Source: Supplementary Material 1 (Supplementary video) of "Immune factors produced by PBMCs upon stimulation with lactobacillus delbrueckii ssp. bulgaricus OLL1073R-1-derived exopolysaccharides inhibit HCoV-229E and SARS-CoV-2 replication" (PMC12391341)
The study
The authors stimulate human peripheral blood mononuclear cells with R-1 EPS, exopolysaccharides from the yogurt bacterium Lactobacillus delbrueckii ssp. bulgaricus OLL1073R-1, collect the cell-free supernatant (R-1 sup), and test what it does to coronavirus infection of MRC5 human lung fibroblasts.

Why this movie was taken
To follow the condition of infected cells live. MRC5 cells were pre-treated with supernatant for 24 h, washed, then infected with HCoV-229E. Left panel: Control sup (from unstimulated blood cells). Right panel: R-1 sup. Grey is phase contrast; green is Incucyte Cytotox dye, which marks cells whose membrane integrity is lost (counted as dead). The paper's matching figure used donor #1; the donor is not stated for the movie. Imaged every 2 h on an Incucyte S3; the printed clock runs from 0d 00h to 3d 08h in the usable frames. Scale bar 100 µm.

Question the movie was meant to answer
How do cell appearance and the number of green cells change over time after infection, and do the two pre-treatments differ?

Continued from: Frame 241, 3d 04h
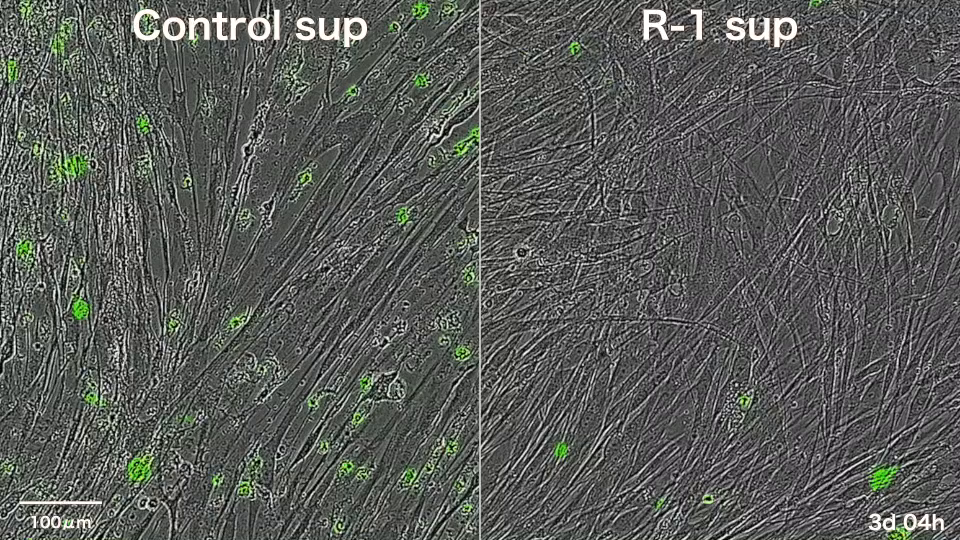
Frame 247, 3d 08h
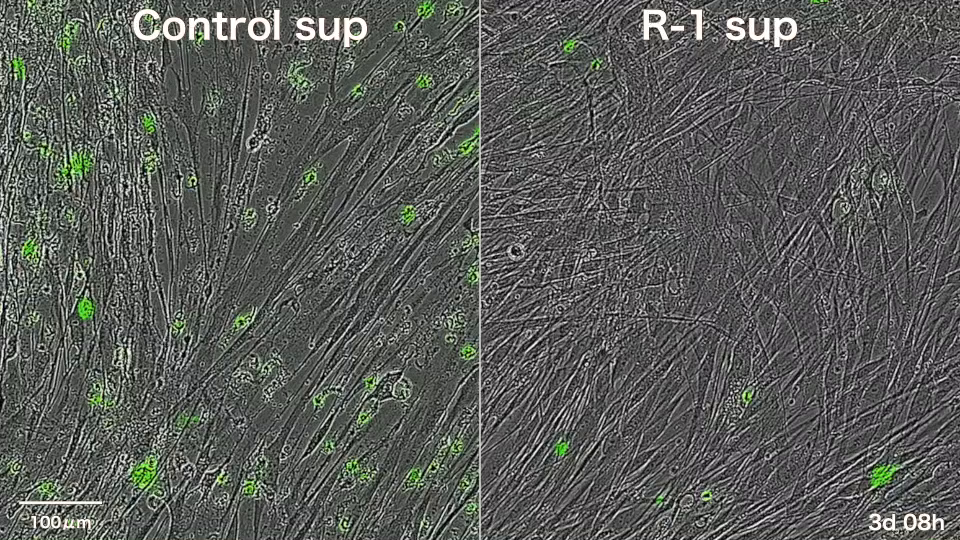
The control sheet is now failing through loss of shape and tension, and dye uptake follows close behind but still mostly weakly. The thick dense bundle becomes thinner and less fibrous, a blocky refractile body appears within it, and granular material spreads among the cells below. Fibroblasts there are probably losing adhesion and breaking up; the order the sheet had gained while aligning over the first two days is now lost, and it is less aligned than at the start. The fan's large granular patch separates into clumps with only weak Cytotox signal, its beaded strand shortens, and the star-shaped cell keeps its round, balloon-like swelling. About eight sites are newly positive, mostly faint; the largest is a collapsed clump high in the diagonal bundles, so dye uptake continues to trail collapse.

After R-1 sup, most fibroblasts stay elongated in continuous bundles, with no fall in alignment, and the bright positives persist. A second small positive becomes distinct near the top. On the far side the swollen bodies are still there, now among granules and with faint signal inside, so injury is not absent. The round cell still excludes dye after about 64 h.

By 80 h, R-1 sup has about seven positives against about forty in the control, and far less collapse. This fits limited or delayed infection, but one field per treatment shows neither viral load nor mechanism.

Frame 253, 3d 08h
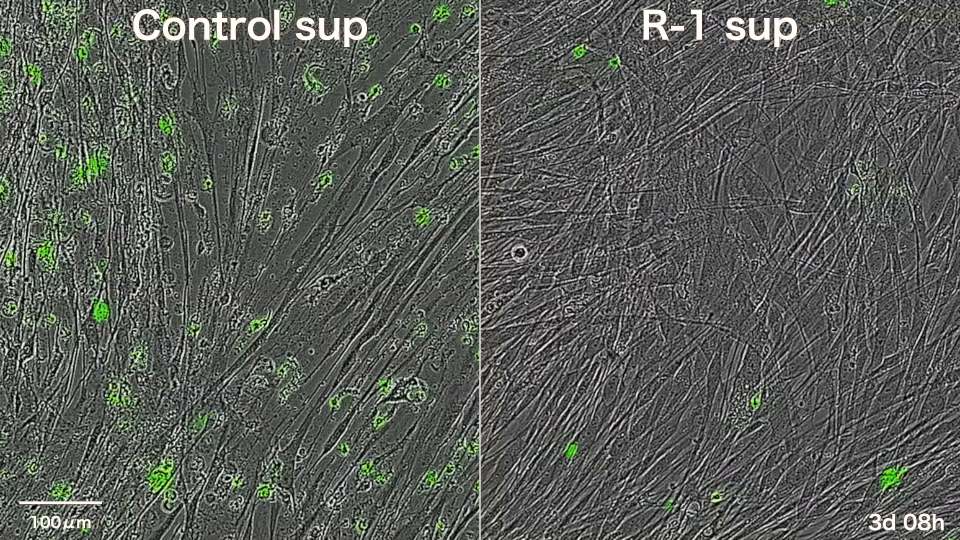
The control fibroblasts that had already collapsed are now losing membrane integrity in larger numbers, so dye uptake is catching up with shape loss. About thirteen sites inside the sheet turn positive in one 2 h step, the largest rise so far, bringing the field to roughly fifty; a further handful at the dense edge merely entered as the view shifted. The blocky body in the thick bundle, nearly unlabelled before, gains Cytotox signal, as do part of the fan's granular patch and a clump higher in the fan. A clump lower in the dense bundles also shows broader signal. Together these support collapse before membrane rupture, with a variable lag. Fresh injury continues too: a cell along a diagonal bundle condenses into a dark, beaded strand, and a granular, mostly unlabelled clump appears higher up.

After R-1 sup, bundles stay continuous, and the small positives near the top persist, slightly more distinct. In the swollen, granular group on the far side the faint signal sharpens into small spots, still weak but stronger than before, so these cells are probably beginning to lose membrane integrity. The group has not visibly spread to its neighbours. The long-lived round cell still excludes dye. R-1 injury thus stays sparse and local, fitting delayed or limited infection rather than complete protection.

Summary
MRC5 fibroblasts form an aligned, adherent sheet. HCoV-229E is known to replicate in the cytoplasm, and Cytotox reports only the late loss of membrane integrity. Through about 36 h both cultures behaved as living sheets: cells crawled, closed gaps and aligned, with R-1 sup starting more crowded and criss-crossed and staying less ordered. A few weak control spots appeared around 28–32 h but faded. Lasting membrane failures began at about 40 h in the control and about 44 h after R-1 sup. Control deaths then accumulated cell by cell, to roughly eight at 60 h, thirteen to fifteen at 64 h, the mid-twenties by 72 h and forty to fifty at 80 h. Many control fibroblasts first collapsed into granular, refractile clumps, then took up dye. From about 64 h the control also lost the alignment it had gained, ending less ordered than it began. After R-1 sup, positives levelled off at about five to eight and alignment held. The pattern fits asynchronous viral killing that R-1 sup limits or delays, probably through a state induced before infection, though virus was never imaged. The timing agrees with other work: in MRC-5 cells infected at one infectious unit per cell, about 90% carried viral nucleocapsid and titre peaked at 48 h, with clear cytopathic effect afterwards (PMC12802182).

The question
The movie answers partly. It clearly shows how appearance and death change in these two fields. At 0 h and 36 h both sheets are viable with almost no clear Cytotox signal. By 64 h the control has roughly three times as many positives as R-1 sup (thirteen to fifteen against four or five). At 80 h it has about six times as many, with extensive collapse, while R-1 sup keeps elongated, continuous fibroblasts. The pre-treatments therefore differ, mainly after 60 h. Part of the control count at the edges comes from field drift, but most new positives arise inside the sheet. The printed clock moves in 4 h steps and images are 2 h apart, so times are good to a few hours. One field each, unequal starting layouts and no uninfected culture leave generality and cause unproven. The movie also cannot separate blocked infection from delayed infection or slower killing.

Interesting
First, collapse precedes dye uptake, by about 2–4 h in some control cells and longer in others, and the first clear R-1 death shows the same order. Infected cells may lose adhesion and cytoskeletal order before their membranes rupture, so Cytotox undercounts injury. One collapsing control cell also balloons. In other cell types, 229E activates caspase-3, which opens gasdermin E pores, while the viral protease inactivates gasdermin D (PMC11209299). I am fairly sure of the order, not the mechanism here. Caspase-3 reporters and gasdermin E loss in MRC5 would test it.

Second, collapse looks locally grouped in the diagonal bundles near 68 h, yet Cytotox positives as a whole lie no closer together than chance at 64–68 h and become more evenly spread later. This argues against a few expanding foci and for many infected cells dying at different times, although close positives can merge in the count. My confidence is low to moderate. A reporter virus, and neutralizing antibody added after entry, would test it.

Third, a group of swollen cells appears after R-1 sup around 76 h, persists, turns granular and gains weak signal by 80 h, while another swollen body simply disappears. Protection may therefore be delayed or incomplete in some cells. My confidence is low, since vacuolation could look similar and a loose dead body can settle on a living cell. Single-cell tracking with viral RNA staining, an uninfected R-1 culture and imaging beyond 80 h would help.

